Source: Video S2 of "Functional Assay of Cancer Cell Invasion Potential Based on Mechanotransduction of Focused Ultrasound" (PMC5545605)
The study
The authors apply low-intensity focused ultrasound, a non-contact mechanical stimulus, to cultured human prostate and bladder cell lines that differ in invasiveness, and image intracellular calcium in hundreds or thousands of cells at once.

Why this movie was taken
It is one of four prostate-line recordings made for comparison. It shows PNT1A cells plated on a culture dish and loaded with Fluo-4 AM (greyscale, brighter when intracellular calcium rises), in a single widefield epifluorescence view at 4× magnification. No drug is described for this recording. A 38-MHz transducer is aimed at the cell layer; its focus is about 150 µm across. A red asterisk marks the centre of the focus and is displayed only while ultrasound is on. In the stated protocol, imaging lasts 300 s at 1 Hz, with ultrasound from 50 to 200 s. Playback is 60× real time; the movie has 149 frames, so probably about 2 s per frame (inferred). No clock or scale bar is visible in the first and last frames.

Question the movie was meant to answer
Does calcium fluorescence in PNT1A cells change during or after ultrasound stimulation, and if so, when and where relative to the focus?

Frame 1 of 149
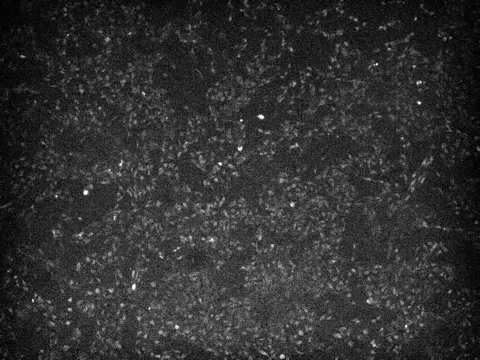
These are PNT1A cells, an immortalized line from normal prostate epithelium that is generally treated as non-invasive, growing as a patchy adherent layer of many hundreds of cells. A resting epithelial cell holds cytosolic calcium near 100 nM, against millimolar levels outside and high levels in the endoplasmic reticulum, because membrane and ER pumps keep exporting or storing it. Opening channels in either membrane therefore produces a fast rise, which trapped Fluo-4 reports as brighter fluorescence. Focused ultrasound will test whether mechanical force opens such a route. In other cells, candidates include stretch-sensitive channels, and ATP release that activates purinergic receptors and IP3-driven store release, which can carry the signal to cells outside the focus. The focus should cover only a small group of cells, so local and spreading responses can be separated.

The layer now appears to be at baseline: no asterisk marks ultrasound, most cells glow only dimly, and no cluster or wavefront of bright cells stands out. The few scattered, very bright, often compact cells are probably rounded, damaged or heavily loaded with dye, though one frame cannot exclude spontaneous calcium transients. Fluo-4 intensity also varies with loading and with the uneven illumination, so each cell's own change over time will matter more than its brightness here.

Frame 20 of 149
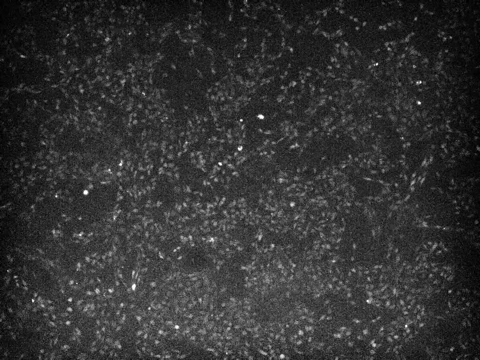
The PNT1A layer stays close to resting calcium through this pre-stimulus stretch, about 40 s if the inferred timing holds. No asterisk has appeared, and no strong transient or group of brightening cells stands out. Calcium leak into the cytosol and pump-driven removal therefore appear balanced across the population, without waves or synchronized activity. The layer is not perfectly silent: a cell near the field edge brightens modestly from about frame 12 to 20, and two elongated cells brighten faintly around frame 18. These are probably weak spontaneous releases, though one recording at this noise level leaves them uncertain.

The scattered very bright cells hold nearly the same intensity and position throughout. Such persistence makes short spontaneous transients an unlikely explanation, and favours the earlier guess of rounded, damaged or dye-heavy cells, though chronically raised calcium would look the same. Because the layer is this quiet, a clear rise after ultrasound starts would stand out against the baseline, and its timing and distance from the focus could be judged.

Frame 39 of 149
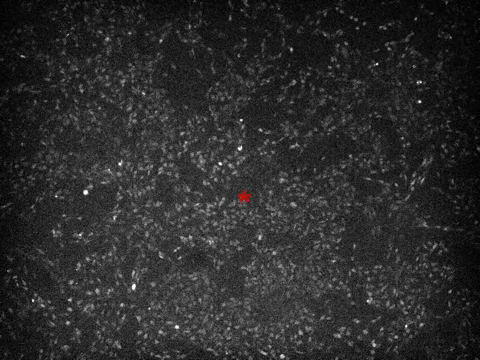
The PNT1A cells do not answer the first roughly 25 s of ultrasound with a clear calcium rise, although the force visibly reaches the dish. The asterisk appears at frames 24-25, close to the planned 50 s onset, yet no cells around it brighten and no wave spreads outward; only one or two distant cells are starting to brighten by frame 39. Force on the attached layer is therefore not opening enough calcium entry or store release to overcome pumping and buffering. The asterisk hides the few cells at the very centre, so a response there could be missed.

Within about 4 s of onset, one very bright, compact cell vanishes from its place, probably carried off. Several other rounded cells shift away from the focus, the farthest by about a cell width, while firmly attached bright cells stay put. This outward push fits acoustic streaming along the dish acting on loosely held cells. The field also dims by roughly 12% within about 8 s of onset and then levels off, too abruptly for Fluo-4 bleaching, so it probably reflects focus or background light rather than calcium.

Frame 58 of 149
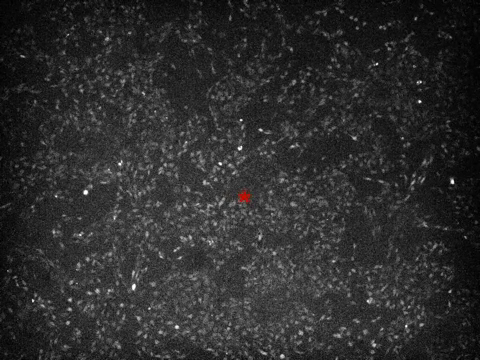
About nine scattered PNT1A cells now show calcium transients, while the rest of the layer stays near rest. The first start at about frames 38-39, some 25-30 s into ultrasound, in two cells well away from the focus. An attached cell with a tapering process, beside a sparse patch, follows from about frame 41, stays high for roughly 25-30 s and is about halfway down by frame 58. Near the field edge, one cell peaks around frame 46; a second, a few cell-widths away, rises as it fades and is still bright. One cell roughly five cell-widths from the focus fires briefly from about frame 52 to 58, the nearest responder so far, but its neighbours stay dim. Rise and recovery in place suggest channel entry or store release followed by pumping, rather than detachment or lasting membrane damage.

The staggered edge pair could reflect ATP passing between neighbours, but two cells are too few to exclude coincidence. No wave travels out from the focus, so spontaneous activity or wider streaming forces remain possible. The scarcity of strong events at baseline favours an ultrasound effect, but the baseline was short.

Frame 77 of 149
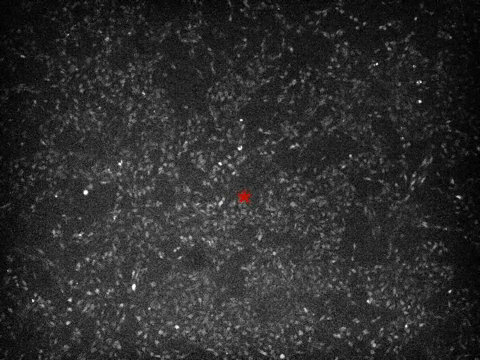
Single PNT1A cells keep firing calcium transients under continued ultrasound, but the layer as a whole stays near rest. Four cells at quite different distances from the focus start almost together at about frames 58-59, one of them elongated, and another follows at about frame 66. Most are above half-height for roughly 12-20 s, one at the field edge for about 30 s, and then decline in place, which fits a pulse of entry or release cleared by pumps. Onset does not follow distance from the focus, which argues against a wave of ATP or IP3 spreading from it.

At the field edge, the second bright cell fades, and the first fires again from about frame 73. A repeat after about a minute shows that this cell survived its first rise and could refill or reopen its calcium source, as in a slow oscillation; the fading neighbour could also have prompted it.

One cell only a few cell-widths from the focus climbs gradually, from about frame 50-60 to a peak near frame 73. So gradual a rise suggests slow entry or release rather than a sharp store discharge. It is the closest candidate yet for a direct mechanical response, but its immediate neighbours stay dim, so responsiveness varies or this event is spontaneous too.

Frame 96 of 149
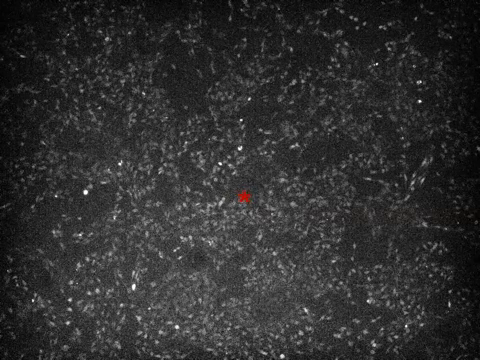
Another PNT1A cell close to the focus now fires a calcium transient, but it remains a single-cell event in a quiet layer. This cell, a few cell-widths from the asterisk, rises clearly from about frame 78, peaks near frame 84 and is near rest by frame 92-96, roughly 25 s in all. The slow-rising cell on the other side of the focus comes down only partly and is still well above its baseline at frame 96, so its entry or release continues or its clearance is slow. The edge cell recovers from its second firing. Recovery under continuing ultrasound implies that the source shut off and pumps cleared the calcium, without lasting membrane damage in those cells.

The three cells that have fired near the focus did so at separate times over about a minute, while cells around them stayed dim. Slow ATP diffusion to unusually sensitive cells is possible, but independent firing is simpler. Well away from the focus, one cell is bright from about frame 76, one fires briefly around frame 89 and two more brighten by frame 96, so proximity still does not predict firing. Close to the planned end of ultrasound, no spreading response has appeared.

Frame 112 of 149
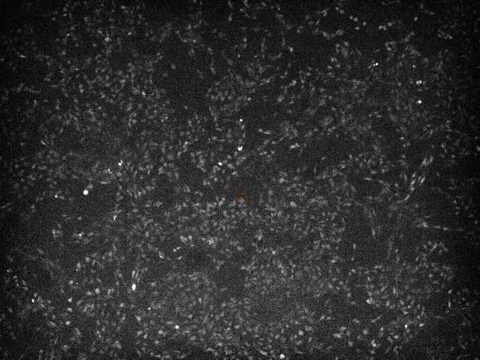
The PNT1A layer shows no population-wide calcium response when ultrasound stops. The asterisk goes off at about frame 100, close to the planned 200 s, and over the next 20-25 s no group of cells brightens and no wave leaves the focus. Release from the acoustic force therefore triggers no detectable collective entry or store release. The displaced rounded cells slip slightly back toward the focus, as expected if streaming had been pushing them. A faint residue of the mark still limits the view of the centre.

The transients already under way subside. An elongated cell far from the focus fades around offset, while a cell near the field edge and a compact one on the far side of the focus peak just after it and dim in place by about frame 110. The slow-rising cell beside the focus declines gradually. This fits pumps clearing calcium on each cell's own schedule rather than a shared shutoff. Two other distant cells brighten anew by about frame 110; one of them already fired during ultrasound. Firing can therefore begin or recur without the acoustic force, which weakens the case that ultrasound is needed for it.

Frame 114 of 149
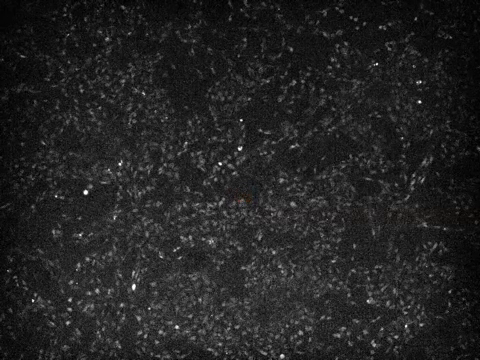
The PNT1A layer remains at resting calcium about 25-30 s after ultrasound ended, apart from the two distant cells whose transients began a little earlier and are still bright. The cells around the former focus keep their relative brightness, with no delayed local rise or spreading wave, so entry and store release still appear balanced by pumping there. The scattered very bright cells also persist in place, as expected for damaged or dye-heavy cells rather than cells in a brief transient.

The whole field loses about a fifth of its brightness over these roughly 4 s, and the cell-free gaps lose proportionally more than the cells. A drop this quick and widespread is probably a change in background light, illumination or display, not bleaching or a synchronized fall in cytosolic calcium. So short a stretch adds little to the question of whether ultrasound promoted the sparse firing, except that two cells can be active without it.

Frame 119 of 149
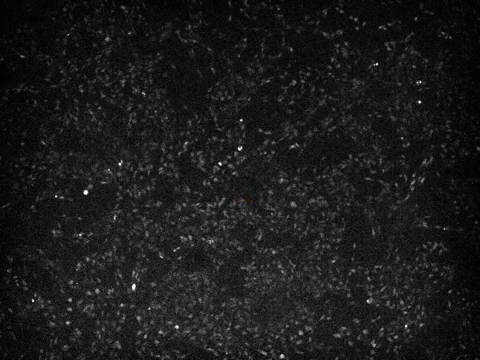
Most of the PNT1A layer stays at resting calcium for another 10 s or so, now roughly 35-40 s after ultrasound ended. Two distant cells, one beside a persistently bright cell and one elongated in a sparse patch, remain near the peak of transients that began after offset. Their neighbours do not follow, so whatever opened their entry or release is not passed on. The cells near the former focus that fired earlier do not fire again, and those around them stay dim. A late response driven by slow ATP diffusion from the focus is therefore becoming less likely, though the faint residue of the asterisk still obscures the very centre. The scattered very bright cells stay in place, so no further detachment is visible.

The field keeps dimming, again more in the cell-free gaps than over the cells, so this still points to background light, illumination or display rather than falling cytosolic calcium. Against that darker image, small rises in dim cells could be missed. Firing with the force removed favours a spontaneous component in the sparse activity.

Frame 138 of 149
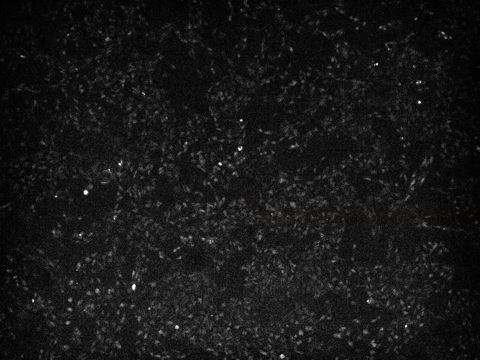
The PNT1A layer holds resting calcium through a further 40 s or so, to about 75 s after ultrasound ended, with no strong new transient. The two distant cells that fired after offset decline in place and are near rest by about frame 136-138, so their pumps clear calcium as in the cells that fired during stimulation. Cells around the former focus, including those that fired earlier, stay dim, so neither delayed store release nor a slowly spreading ATP signal appears. A diffuse haze crosses the far corner around frames 134-137, but it moves as soft out-of-focus discs rather than cell outlines and is probably drifting material, not a calcium wave.

Firing was most frequent during ultrasound: about two dozen transients in roughly 150 s of stimulation, against a few weak rises before it and about two clear ones since. Force or streaming may therefore have tipped some sensitive cells into firing, wherever they sat. The baseline was short, however, and the darker image, now level from about frame 125, could hide weak transients, so the decline afterwards may be overstated. The persistently bright cells stay attached and unchanged.

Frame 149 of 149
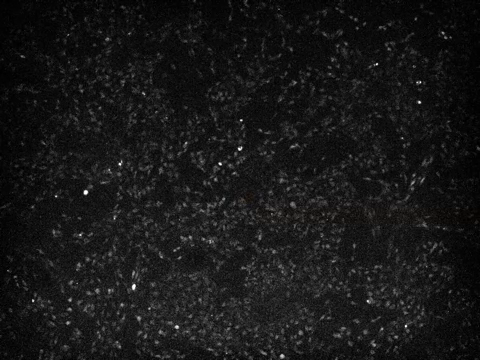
The PNT1A layer ends the recording at resting calcium, about 100 s after ultrasound stopped, with no delayed population response or wave from the former focus. Two small cells, one several cell-widths from the focus and one farther off, become modestly brighter by about frame 140 and stay so to the end, while their neighbours remain dim. These could be weak late calcium rises, but a cell rounding up or shifting, which thickens the dye-filled path, would look similar.

Overall, about two dozen transients in scattered cells came and went during stimulation without recruiting the layer, and a few began without it. PNT1A cells therefore probably lack a sufficiently sensitive mechanical release route, or the ATP relay needed to amplify it, though the movie cannot distinguish these. In PC-3, a strongly invasive line, similar ultrasound drives pannexin-1-dependent release from the ER, and ATP acting on purinergic receptors spreads it; raising pannexin-1 made non-invasive HEK cells responsive (PMC7325310). This weak, non-spreading activity fits a non-invasive line.

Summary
PNT1A cells keep cytosolic calcium low by balancing leak against pumping into the ER and out of the cell; Fluo-4 reports any opening of entry or release routes. Times assume 2 s per frame. The layer was quiet before ultrasound (0 to about 48 s) apart from a few weak single-cell rises. At onset, one bright compact cell vanished and several loosely held rounded cells shifted away from the focus, so the force reached the dish. The first roughly 25 s of ultrasound passed without a clear calcium response. From about 76 s, about two dozen transients occurred in scattered cells, most above half-height for roughly 12-40 s and recovering in place; one edge cell fired twice. Most lay far from the focus; three lay about three to five cell-widths away (from about 104, 120 and 156 s), one of them rising and recovering slowly. No wave or cluster formed. Recovery during continuing ultrasound implies that pumps cleared the calcium and membranes were not lastingly damaged. After ultrasound ended (about 198 s), the remaining transients faded, two distant cells fired (about 215-270 s), one of them for the second time, and the layer otherwise stayed near rest to about 300 s. The field lost half its brightness between about 222 and 250 s, more in cell-free gaps than over cells, so this does not show falling calcium.

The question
The movie answers this partly. It shows no population-wide calcium response during or after ultrasound: frames 1-20 (before), 25-99 (during) and 101-149 (after) show a largely unchanged layer. Sparse single-cell transients did occur during stimulation, from about frame 38 onward, without significant clustering at the focus, and their onset did not depend on distance from it. In the same study's PC-3 recording, by contrast, cells nearest the focus brighten first and a large response spreads outward within about 20-50 s of onset. Whether ultrasound caused the sparse PNT1A firing remains unresolved. It was most frequent during stimulation, but weak rises came before, two clear transients came after, the baseline was short, there is no sham recording, and the late dimming could hide events. The study's weakly invasive BPH-1 recording also shows scattered single-cell firing before, during and after ultrasound, which favours a spontaneous component. The asterisk hides the cells at the very centre, so a small, brief response there cannot be excluded.

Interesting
1. Most firing cells lay well outside the focus, roughly as expected if any cell in the layer could fire. Streaming, diffusing ATP or spontaneous activity could explain this. I am confident of the positions, but not of the cause. Sham and off-dish focus recordings, tracer beads, and apyrase or purinergic blockers would separate these.

2. Active cells did not recruit most neighbours, although two cells near the field edge fired in succession and the first then fired again. In PC-3, apyrase and purinergic blockers abolish the response, and pannexin-1 supports both store release and ATP release (PMC7325310); PNT1A cells may have too little of this relay. Moderate confidence in poor spread; low in the mechanism. Local ATP puffs, single-cell poking and pannexin-1 overexpression would test it.

3. Loosely held rounded cells served as force sensors: they jumped outward from the focus within seconds of onset, one by about a cell width, and slipped partly back after offset, while attached cells stayed. Radial streaming is the likely cause. That the layer beneath stayed quiet suggests that PNT1A cells tolerate this flow without a strong calcium response. Good confidence in the movement, moderate in streaming as its cause; tracer beads and z-stacks would test it.

